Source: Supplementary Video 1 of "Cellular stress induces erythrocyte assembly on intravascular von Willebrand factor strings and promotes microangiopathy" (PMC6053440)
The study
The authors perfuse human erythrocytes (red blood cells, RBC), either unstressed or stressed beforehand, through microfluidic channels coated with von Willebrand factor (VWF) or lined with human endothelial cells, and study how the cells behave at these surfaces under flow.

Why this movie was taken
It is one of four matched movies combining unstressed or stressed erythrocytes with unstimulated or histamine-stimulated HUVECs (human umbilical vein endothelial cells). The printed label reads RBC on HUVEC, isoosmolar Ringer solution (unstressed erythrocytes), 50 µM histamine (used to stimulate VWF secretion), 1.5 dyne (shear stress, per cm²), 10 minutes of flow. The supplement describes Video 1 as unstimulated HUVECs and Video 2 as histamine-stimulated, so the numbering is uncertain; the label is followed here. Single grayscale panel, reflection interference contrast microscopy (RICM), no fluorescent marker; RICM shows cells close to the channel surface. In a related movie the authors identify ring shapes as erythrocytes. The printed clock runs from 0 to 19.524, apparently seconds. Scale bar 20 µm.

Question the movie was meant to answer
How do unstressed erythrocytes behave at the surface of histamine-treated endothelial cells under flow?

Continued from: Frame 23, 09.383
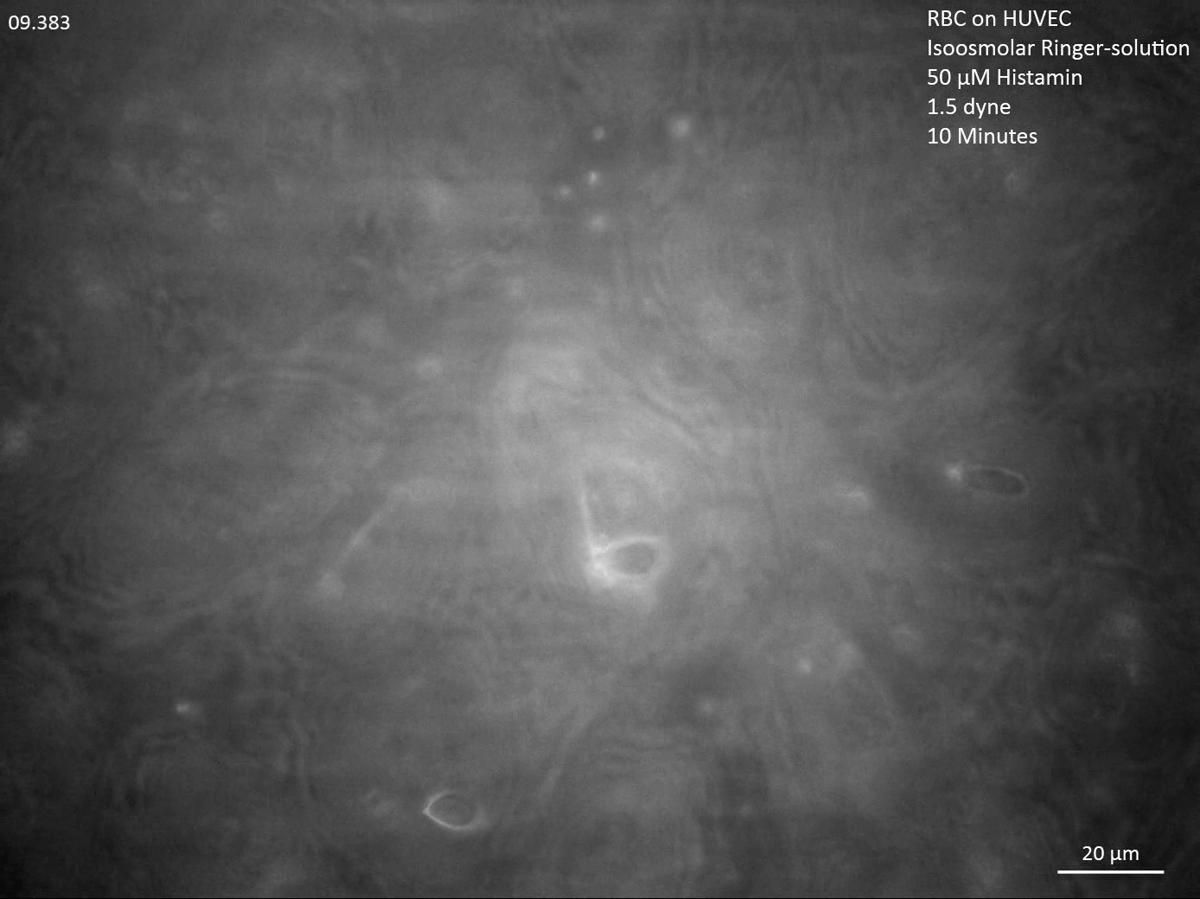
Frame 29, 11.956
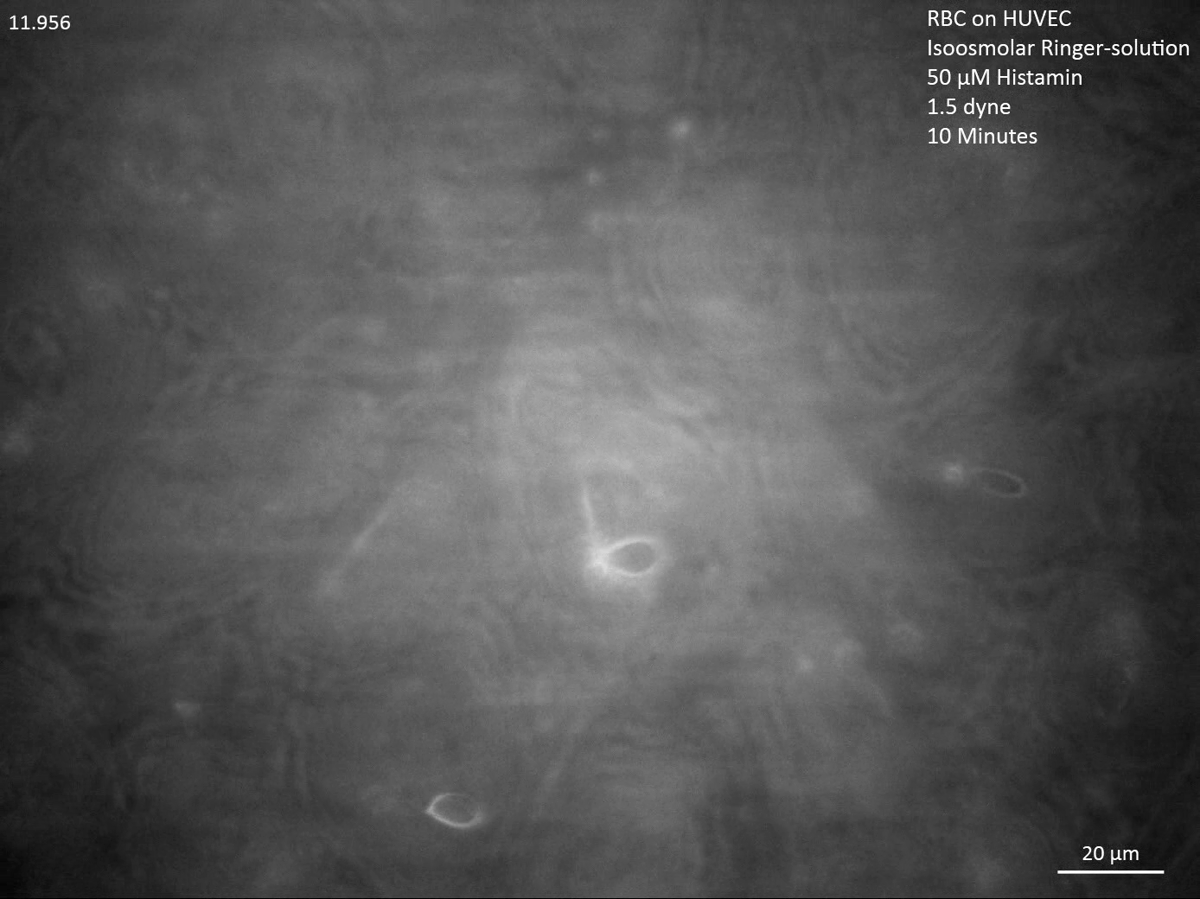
The same two erythrocytes stay arrested for another 2.6 s, with no capture or release, so their upstream contacts have now held for about 12 s of flow. Both have shifted downstream by only about half a micrometre since the start. At 11.502 a broad blur drawn out along the flow, near the opposite side of the field from the lower teardrop, is gone by the next frame, so another free cell probably passed uncaptured.

By 11.956, small spots across the endothelial layer dim together while the central and lower erythrocytes show clearer, more complete rims. A simultaneous change in such distant places points to a small focus shift rather than a cellular response, so the shorter-looking strand and the slight offsets of the cell outlines, under a micrometre, should not be read as retraction or creep.

If focus did move, the central ring sharpening while its strand and the bright patch below it fade suggests that a separate erythrocyte body lies at a different height from an endothelial strand and patch. That modestly strengthens both earlier identifications. The cell's angular downstream end is smooth again, which argues against progressive spreading. The anchoring molecule remains unknown.

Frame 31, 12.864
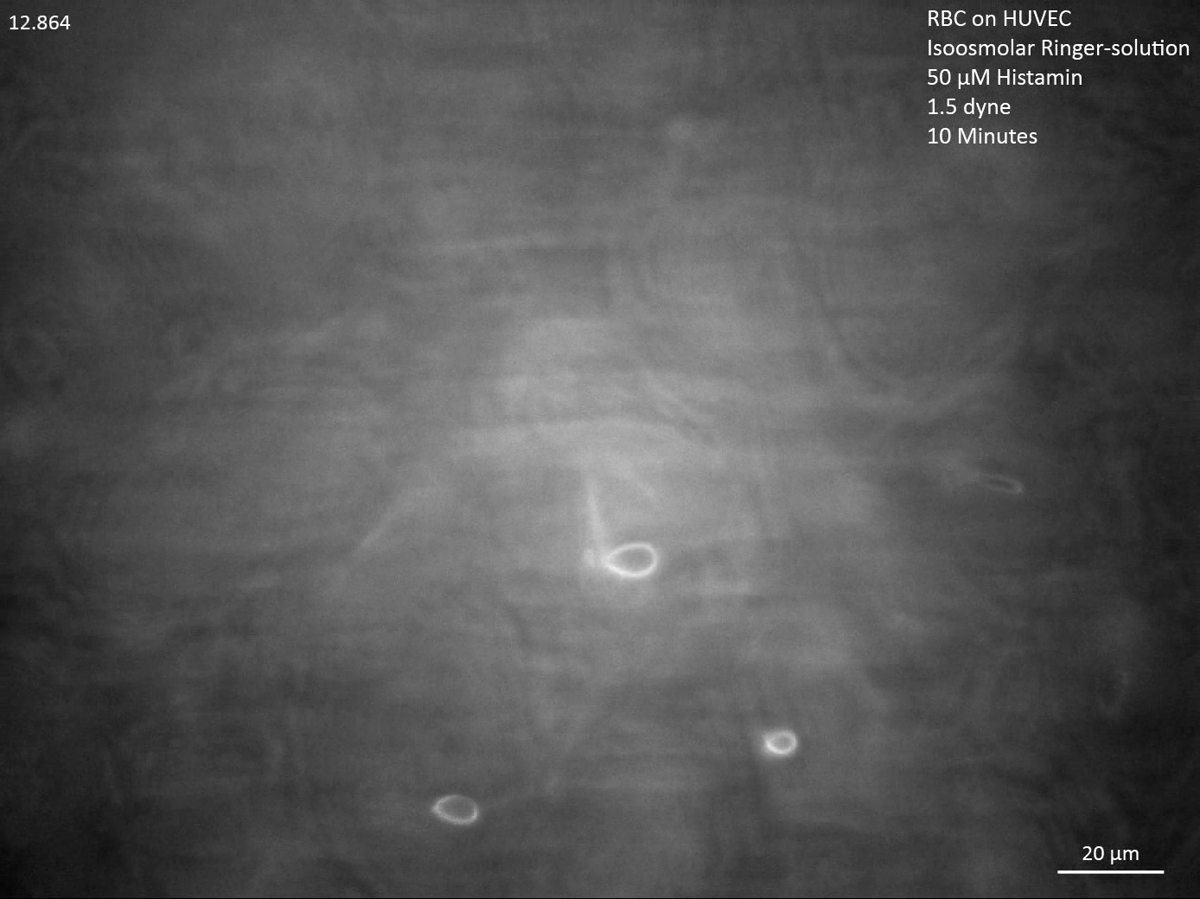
The layer probably captures a new erythrocyte. A small ring, absent at 11.956, appears by 12.410 in the lower part of the layer, downstream of the centre, and is still there at 12.864. Unlike the pinned cells, it shifts about 2.5 µm downstream in 0.45 s, with its upstream and downstream edges both moving. That is far too slow for free flow and suggests young, few bonds that slip or re-form, or a body swinging on a short tether. Its outline also shortens and rounds, but the outlines of the two older cells tighten over the same interval, so the continuing focus shift probably explains much of that.

Its upstream end now lies within about 2 µm of where the lost cell's point was, so that cell's site may have been reused, or that cell may have stayed tethered out of view. The focus shift, which also fades the endothelial spots and narrows the right-hand oval, could have helped reveal it, but sharp rings elsewhere at 11.956 make pure unmasking less likely than arrival.

The two older cells hold. The central one now shows a clean teardrop, its point against the fading patch, making a bound erythrocyte the strong reading.

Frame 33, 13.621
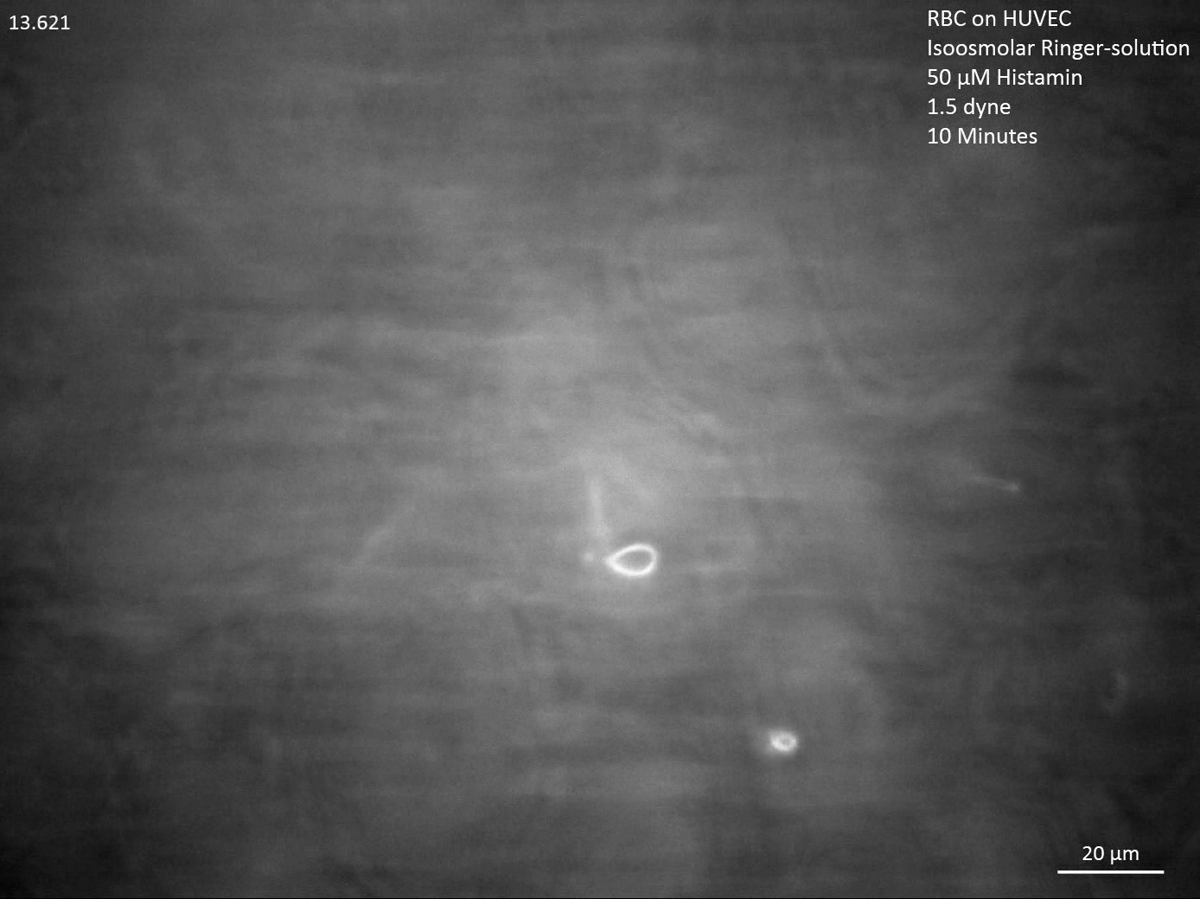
The endothelial layer loses a second erythrocyte. The lower teardrop, arrested since the start, is still in place at clock 13.167 and gone by 13.621. Its outline had been drawing in from both ends as the focus shifted, but it did not slide downstream beforehand, which suggests abrupt failure of the last bonds. Focus drift alone is a poor explanation for the loss because the ring is bright just before it vanishes and the central cell stays sharp, but a tethered cell swinging out of RICM range cannot be excluded. Holding for 13 s evidently did not make the attachment permanent.

The newcomer stays and nearly stops sliding, moving less than 1 µm, which strengthens the case for capture. Its ring shrinks to about 5 µm, but the outlines of the other cells have tightened along with it since 11.956. A shared change of optical plane, now probably cutting the cells higher above the endothelium, explains this better than a change in the newcomer's own shape.

The central cell holds, but a narrow gap now separates its point from the speck beside it, so that speck need not be its anchor. The right-hand oval collapses to a thin line with a bright spot downstream, so the spot noted earlier is not a sign of an attachment site, and an endothelial surface feature remains the better reading.

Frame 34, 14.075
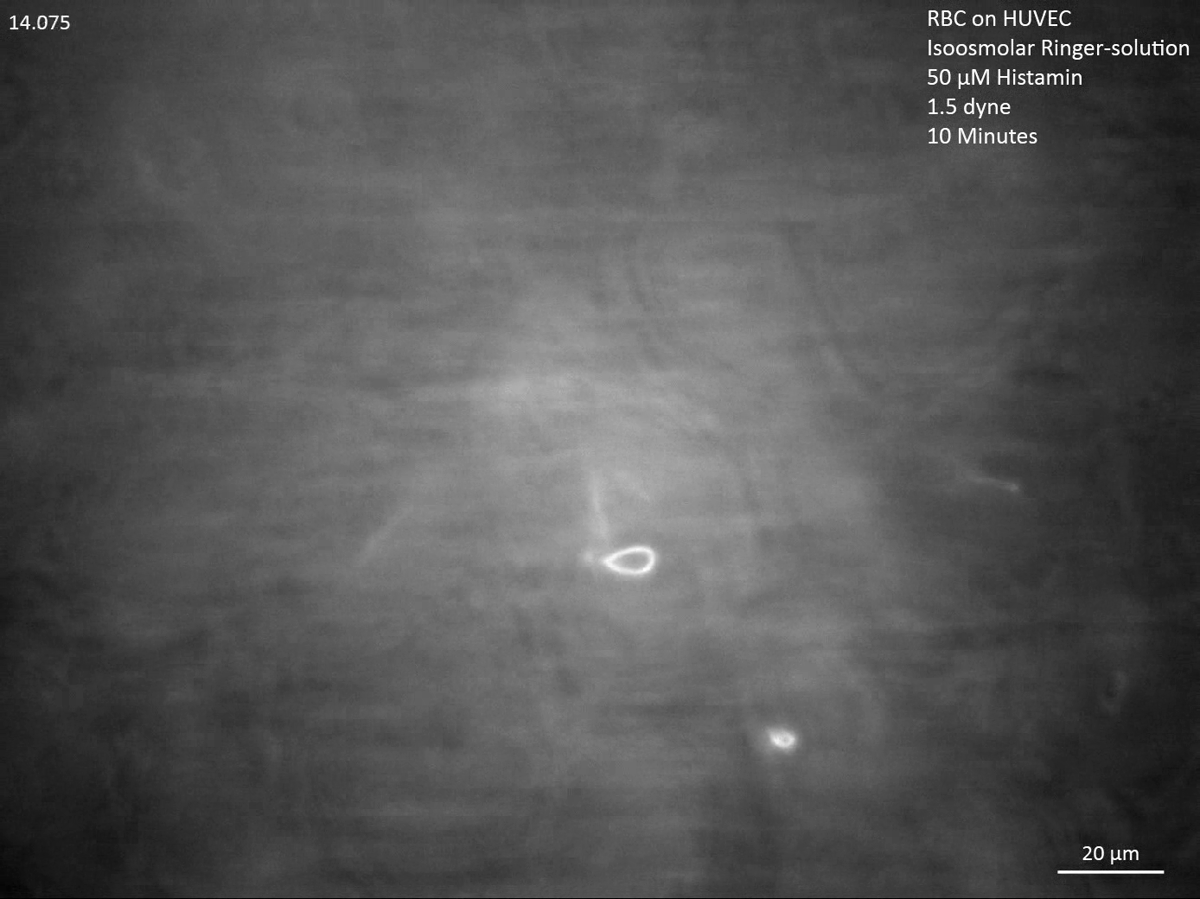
The newcomer has now come to rest, while the layer neither gains nor loses an erythrocyte. After sliding about 2 µm when it first appeared, it now stays within about 1 µm and no longer moves downstream, so its contact is carrying the full drag. Its ring closes further around a smaller dark centre. The body may be tilting or changing height over its attachment, but the drifting focus could do the same, so this is not evidence of spreading.

The central erythrocyte stays arrested as a slightly longer, slimmer teardrop. Its point lies a fraction of a micrometre farther upstream, against the flow, so it is not slipping. More likely the tapered end has tilted or a different level of it is in focus. The gap to the speck narrows again, so that gap says little about whether the speck is the anchor.

The second lost cell has not reappeared, which makes true detachment somewhat more likely than a brief swing out of view.

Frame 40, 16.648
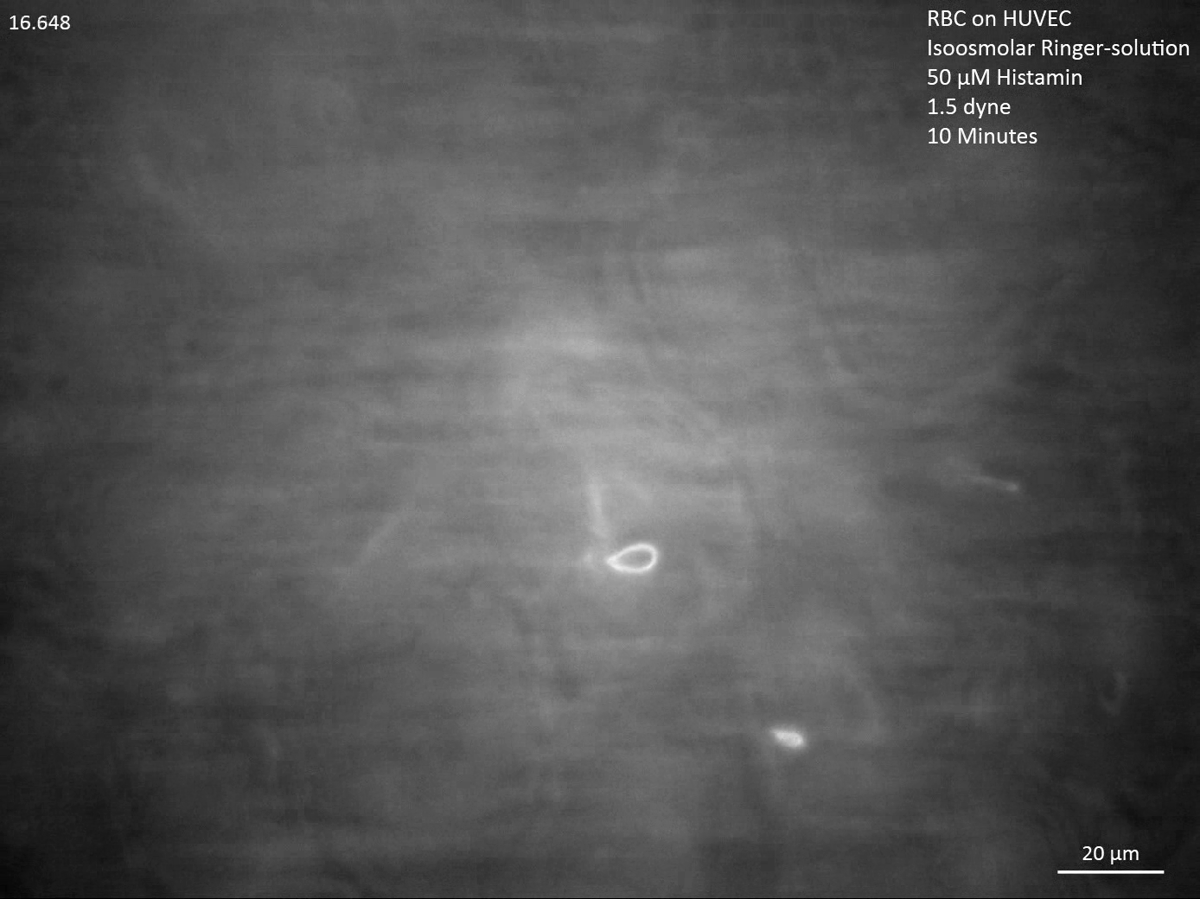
The layer neither gains nor loses an erythrocyte, and the newcomer has now held for more than 4 s. It keeps a small ring shape until 16.194, then by 16.648 becomes a solid, slightly elongated body, narrower upstream, with its centre only about 1 µm farther downstream. Drag has probably tipped the cell around an upstream contact, so that less of its rim lies in the optical plane. A change in height would look similar, and one frame cannot show whether this is a lasting reorientation, a slip or the start of release.

The central erythrocyte also stays arrested. Its point sits about half a micrometre farther downstream than at 14.075, undoing the earlier upstream shift, and its downstream end is slightly tilted. This fits a deformable body swaying about a fixed contact better than steady creep. The right-hand structure remains a thin line, and neither lost cell returns, further favouring true detachment.

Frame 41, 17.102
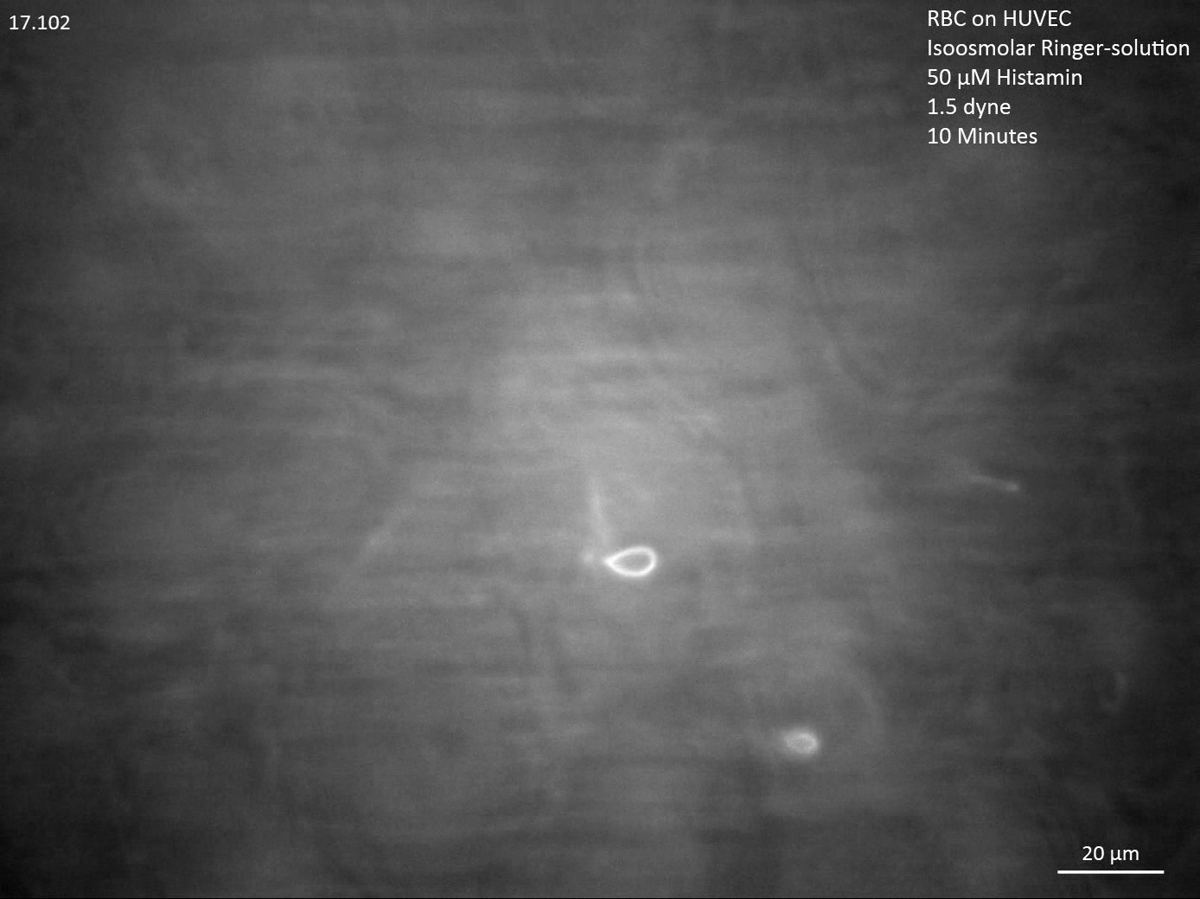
The newcomer is slipping again: its body moves about 2.5 µm downstream in 0.45 s, and its upstream and downstream edges shift together. The cell therefore did not simply swing around a fixed point at its edge. More likely, rear bonds broke and new ones formed ahead, or a thin tether out of view lengthened or swung. Free flow would have carried it tens of micrometres or more, so it is still restrained. The solid shape at 16.648 was temporary, since a dimmer small ring with a dark centre is back, and may have marked the body tipping just before this slip. The rest reported at 14.075 was thus a pause in stop-and-go movement, not a lasting arrest.

The central erythrocyte holds. Its tilted downstream end swings back into line with the flow while its point stays within about half a micrometre, supporting sway about a firm upstream contact. The two erythrocytes under the same flow thus differ in grip, probably through bond number or strength.

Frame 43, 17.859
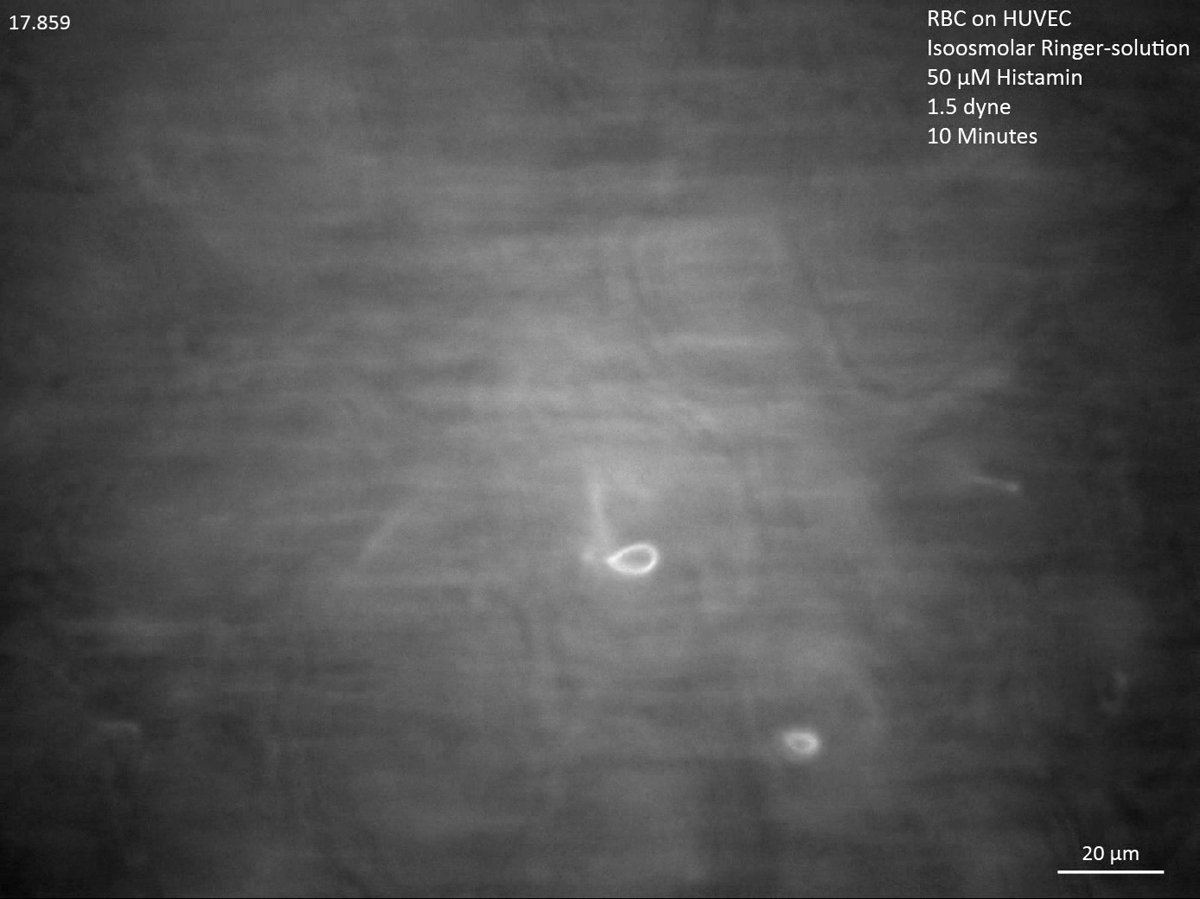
The newcomer's slip stops and its contact carries the full drag again: over the next 0.76 s its body stays within about half a micrometre of where it was at 17.102. This supports stop-and-go movement, with bonds breaking and then re-forming or a tether pulled taut again. At 17.404 it briefly looks more solid and drawn out upstream, then opens into a clearer small ring by 17.859 without moving on. My suggestion that the solid shape marked tipping just before a slip is therefore weaker; it more likely reflects ordinary changes in tilt or height.

The central erythrocyte holds too. Its downstream end swings slightly across the flow, back toward the tilt seen at 16.648, while its point stays within about half a micrometre, as expected for sway about a firm upstream contact.

A faint short streak upstream, low over the layer, appears only at 17.859. It may be an erythrocyte passing close to the endothelium, but it is not evidence of capture.

